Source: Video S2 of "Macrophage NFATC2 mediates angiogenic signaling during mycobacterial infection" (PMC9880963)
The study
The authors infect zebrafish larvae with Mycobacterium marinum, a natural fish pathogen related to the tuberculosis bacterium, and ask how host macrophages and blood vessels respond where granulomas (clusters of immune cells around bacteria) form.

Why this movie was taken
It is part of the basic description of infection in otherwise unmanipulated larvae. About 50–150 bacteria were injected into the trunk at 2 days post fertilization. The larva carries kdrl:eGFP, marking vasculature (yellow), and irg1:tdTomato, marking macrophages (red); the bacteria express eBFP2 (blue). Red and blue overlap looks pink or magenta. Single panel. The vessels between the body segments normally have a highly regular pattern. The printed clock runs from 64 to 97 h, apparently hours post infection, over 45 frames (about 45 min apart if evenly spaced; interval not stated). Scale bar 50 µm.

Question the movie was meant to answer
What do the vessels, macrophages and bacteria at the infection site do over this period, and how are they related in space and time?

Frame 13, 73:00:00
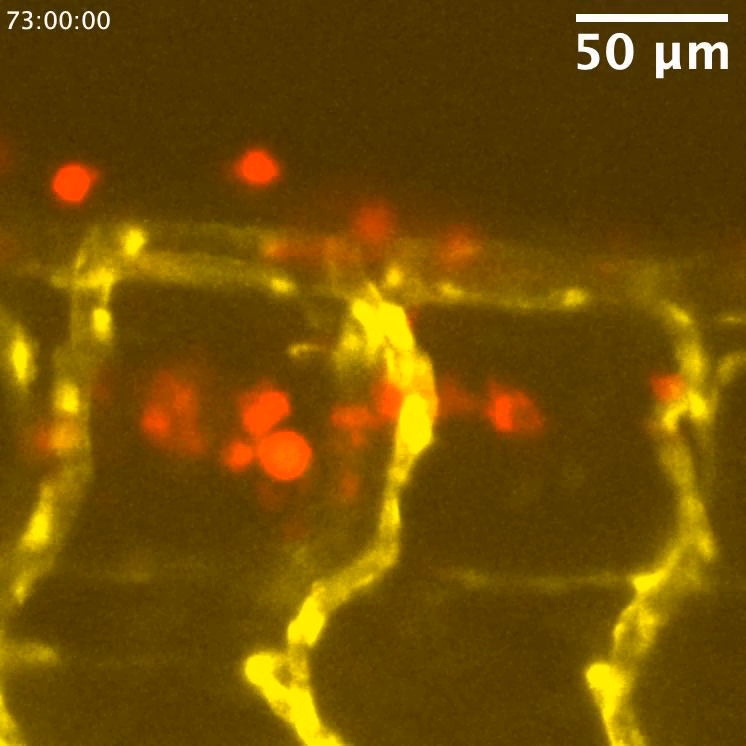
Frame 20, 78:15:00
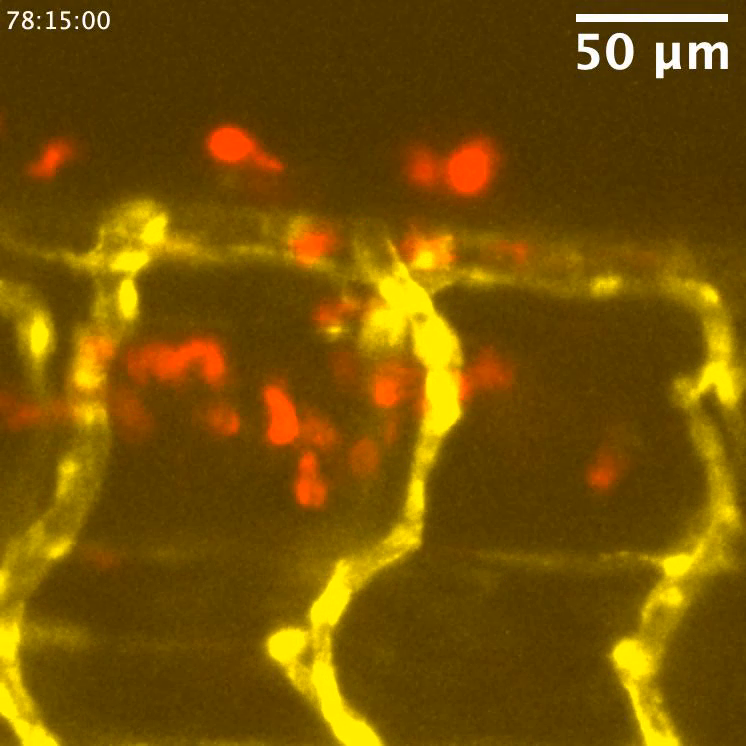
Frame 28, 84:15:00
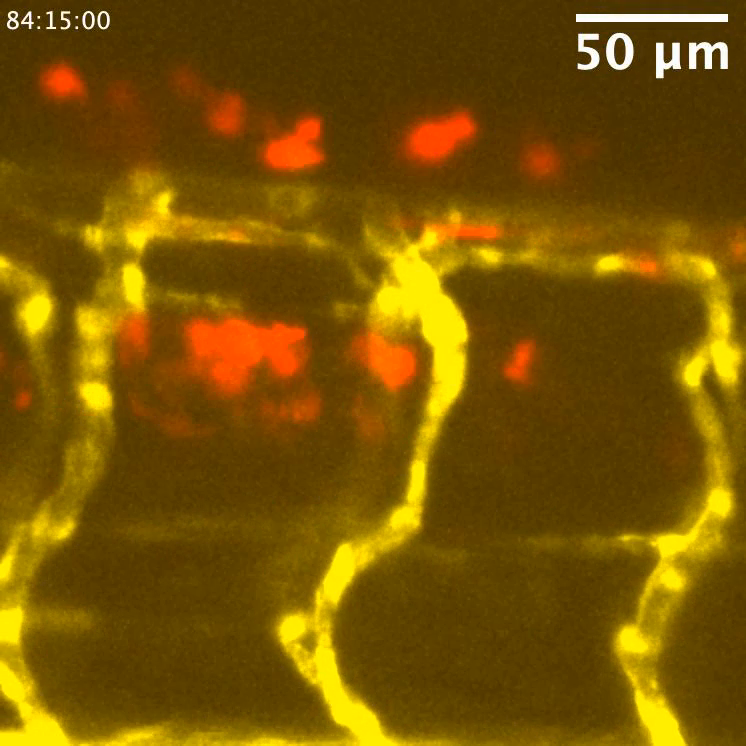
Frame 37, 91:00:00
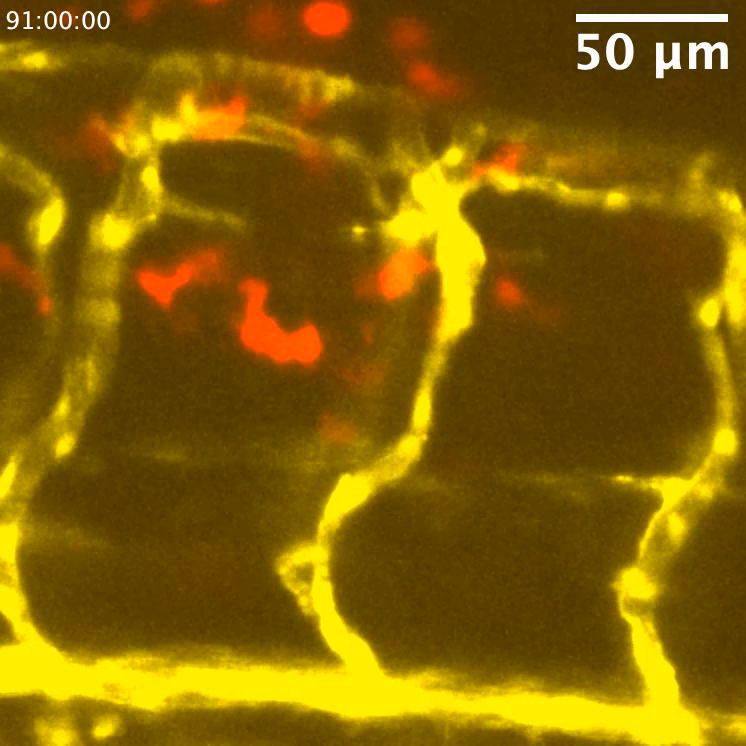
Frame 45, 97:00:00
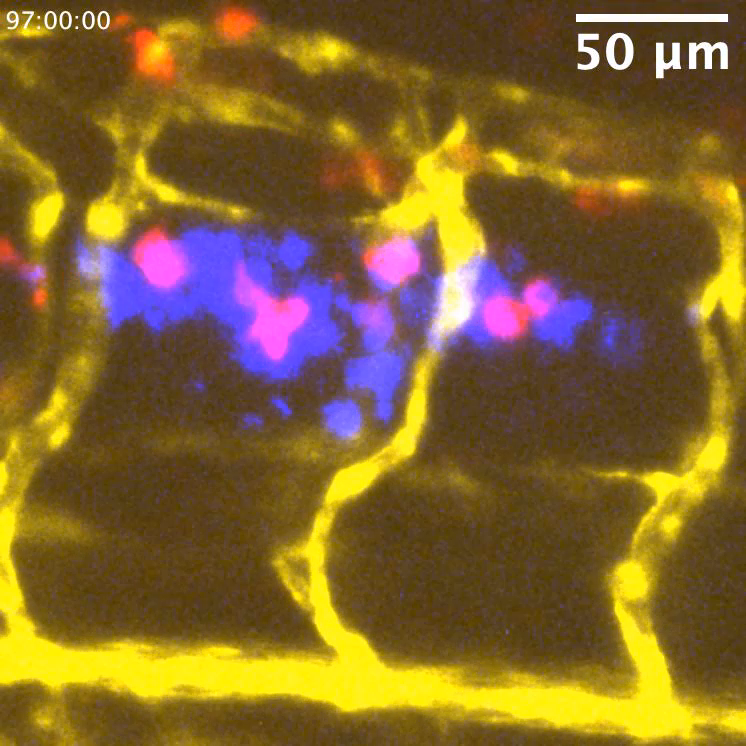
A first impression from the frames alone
Two facing endothelial processes approach along one line and a faint thread finally seems to span the gap. Seen: a short kdrl:eGFP process on the middle vessel and a later one from the far-side vessel lie at the same dorsoventral level. The far-side one is about 30 µm long by 80:30, then changes little in length while it brightens and its base broadens. Fine filaments and a faint thread appear across the gap only from about 94:45. Inference: paired ectopic sprouting toward anastomosis across an infected segment, with tip exploration continuing while the main processes stand still. The match in level suggests a shared track or a shared cue between the vessels. The movie has no uninfected trunk, and no lumen or flow is shown.

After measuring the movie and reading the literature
Two vessel sprouts face across an infected segment
In one infected zebrafish larva, two neighbouring blood vessels each grew a short sprout facing the other along the upper edge of the bacterial mass, stayed about 27 micrometres apart for some 16 hours, and then showed a very faint thread in the gap that is not proven to be a connection.

What could not be tested comes first. This is one pair of sprouts in one larva. There is no uninfected movie, no second vessel movie, no z-stack and no junction or flow marker, so neither the cause nor any joining is shown.

Two neighbouring intersegmental vessels make extra processes pointing at each other just above the bacterial mass. The right one begins at about 66-68 h and stays short. The left one is absent in all 16 frames before 76 h and reaches about 30 µm by 80:30. From then their tips lie within 1.5 µm of one level in 20 of 24 frames.

They do not approach each other after that. The gap is 24-30 µm in 22 of 22 frames from 80:30 to 96:15, with no trend; only the last frame is shorter, at 21 µm. The left process mainly brightens and its base widens, and other vessels brighten too.

The thread is faint. A straight-line test was negative because it sags. A path search beat all 11 comparison paths in 6 of the last 6 frames. In the centre of the gap, away from the bright tips, it did so in 5 of 6, with frame 41 failing. Against this, 4 of 18 earlier frames also passed in the centre, about 1.5 being expected by chance, so the start of the thread is uncertain. Its colour fits eGFP and not macrophages. At 4-7 grey levels above background and weakest in the middle, it is not shown to be continuous.

The best reading is infection-associated ectopic sprouting with late, thin tip extensions. At the same level the right-hand segment, with fewer bacteria, has no ridge in 44 of 45 frames and only a 10-pixel one in the other. In Fig. 1A the one infected trunk has dorsal cross-vessels and the one uninfected trunk has none. The main rival is normal sprouting, reported to end in fusion with the next vessel; deeper horizontal lines are present here from the start. A shared track is not needed, since both sprouts could follow one bacterial edge.

The paper reports angiogenesis from this movie and its stills show both processes, but in the passages read it does not describe the pairing, the stationary gap or the thread. Dorsal sprouts that send out filopodia and either retract or join the neighbouring vessel were filmed in flt1 mutants. What remains new is small: the timing and standing gap of one pair in an infected segment. A z-stack and an angiogram past 97 h, with uninfected siblings, would settle it.

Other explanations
(a) Physiological sprouting: PMC5362882 describes normal ISV sprouts that fuse with the following ISV, and a deeper horizontal line is present in the right-hand segment in 45 of 45 frames (42-145 px), probably a normal vessel level (inference). Against: the pair is dorsal, starts late, is absent from the right-hand segment and from the one uninfected still. About 15%.
(b) Thread is autofluorescence, tissue boundary or a deeper vessel coming into focus. For: very dim; vessels brighten overall and tissue moves; scattered earlier positive frames. Against: meets both tips, not visible in aligned averages of frames 1-29. About 20%.
(c) Noise, compression or tip glare. Central-gap test beats 11 of 11 nulls in 5 of 6 late frames; paths are chosen for brightness in thread and nulls alike. About 12%.
(d) Macrophage process or red bleed-through: wrong colour. Under 5%.
(e) Shared track or paired cue: level match is real, but two sprouts following one bacterial edge explain it; onsets differ by about 8 h or more. Not separable.
(f) Left process only coming into focus: faint proximal part first, then the tip extends over about 4 h. About 10%.

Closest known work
PMC5234075 (opened in passages) is nearest in behaviour: flt1-mutant dorsal ISV sprouts filmed with filopodia of 1-20 µm; 45% retract, 55% form a patent sprout, 95% of those joining an arterial ISV; start to anastomosis about 12 h in the example. Differs: genetic cause, no infection, venous origin.
PMC9880963 (source, passages and Figs. 1-4 opened): same larva and setting; shows the sprouts, and complete bridges in another larva; gives no sprout dynamics.
PMC5362882 (opened in passages): same infection model; granuloma-linked and physiological ISV sprouts, the latter fusing with the next ISV; macrophage-aided anastomosis only suggested.
PMC5123865 (opened in passages): ectopic vessels between ISVs beside the spinal cord after radial-glia ablation, absent in controls; no infection.
Left as new: the timing and stationary gap of one facing pair in an infected segment.

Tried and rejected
Straight-line thread contrast: negative because the thread sags. First path test used only 5 nulls and full-length paths; repeated with 11 nulls and the central 40%, where frame 41 failed and 4 of 18 earlier frames passed. My first version said only frame 31 stood out before frame 40; that was too generous and is corrected. First registration script failed. Length from the vessel wall is unreliable late. Video S1 as control: no vessel label. Macrophage bleed-through rejected by colour. Searches gave no infection time-lapse of facing sprouts.

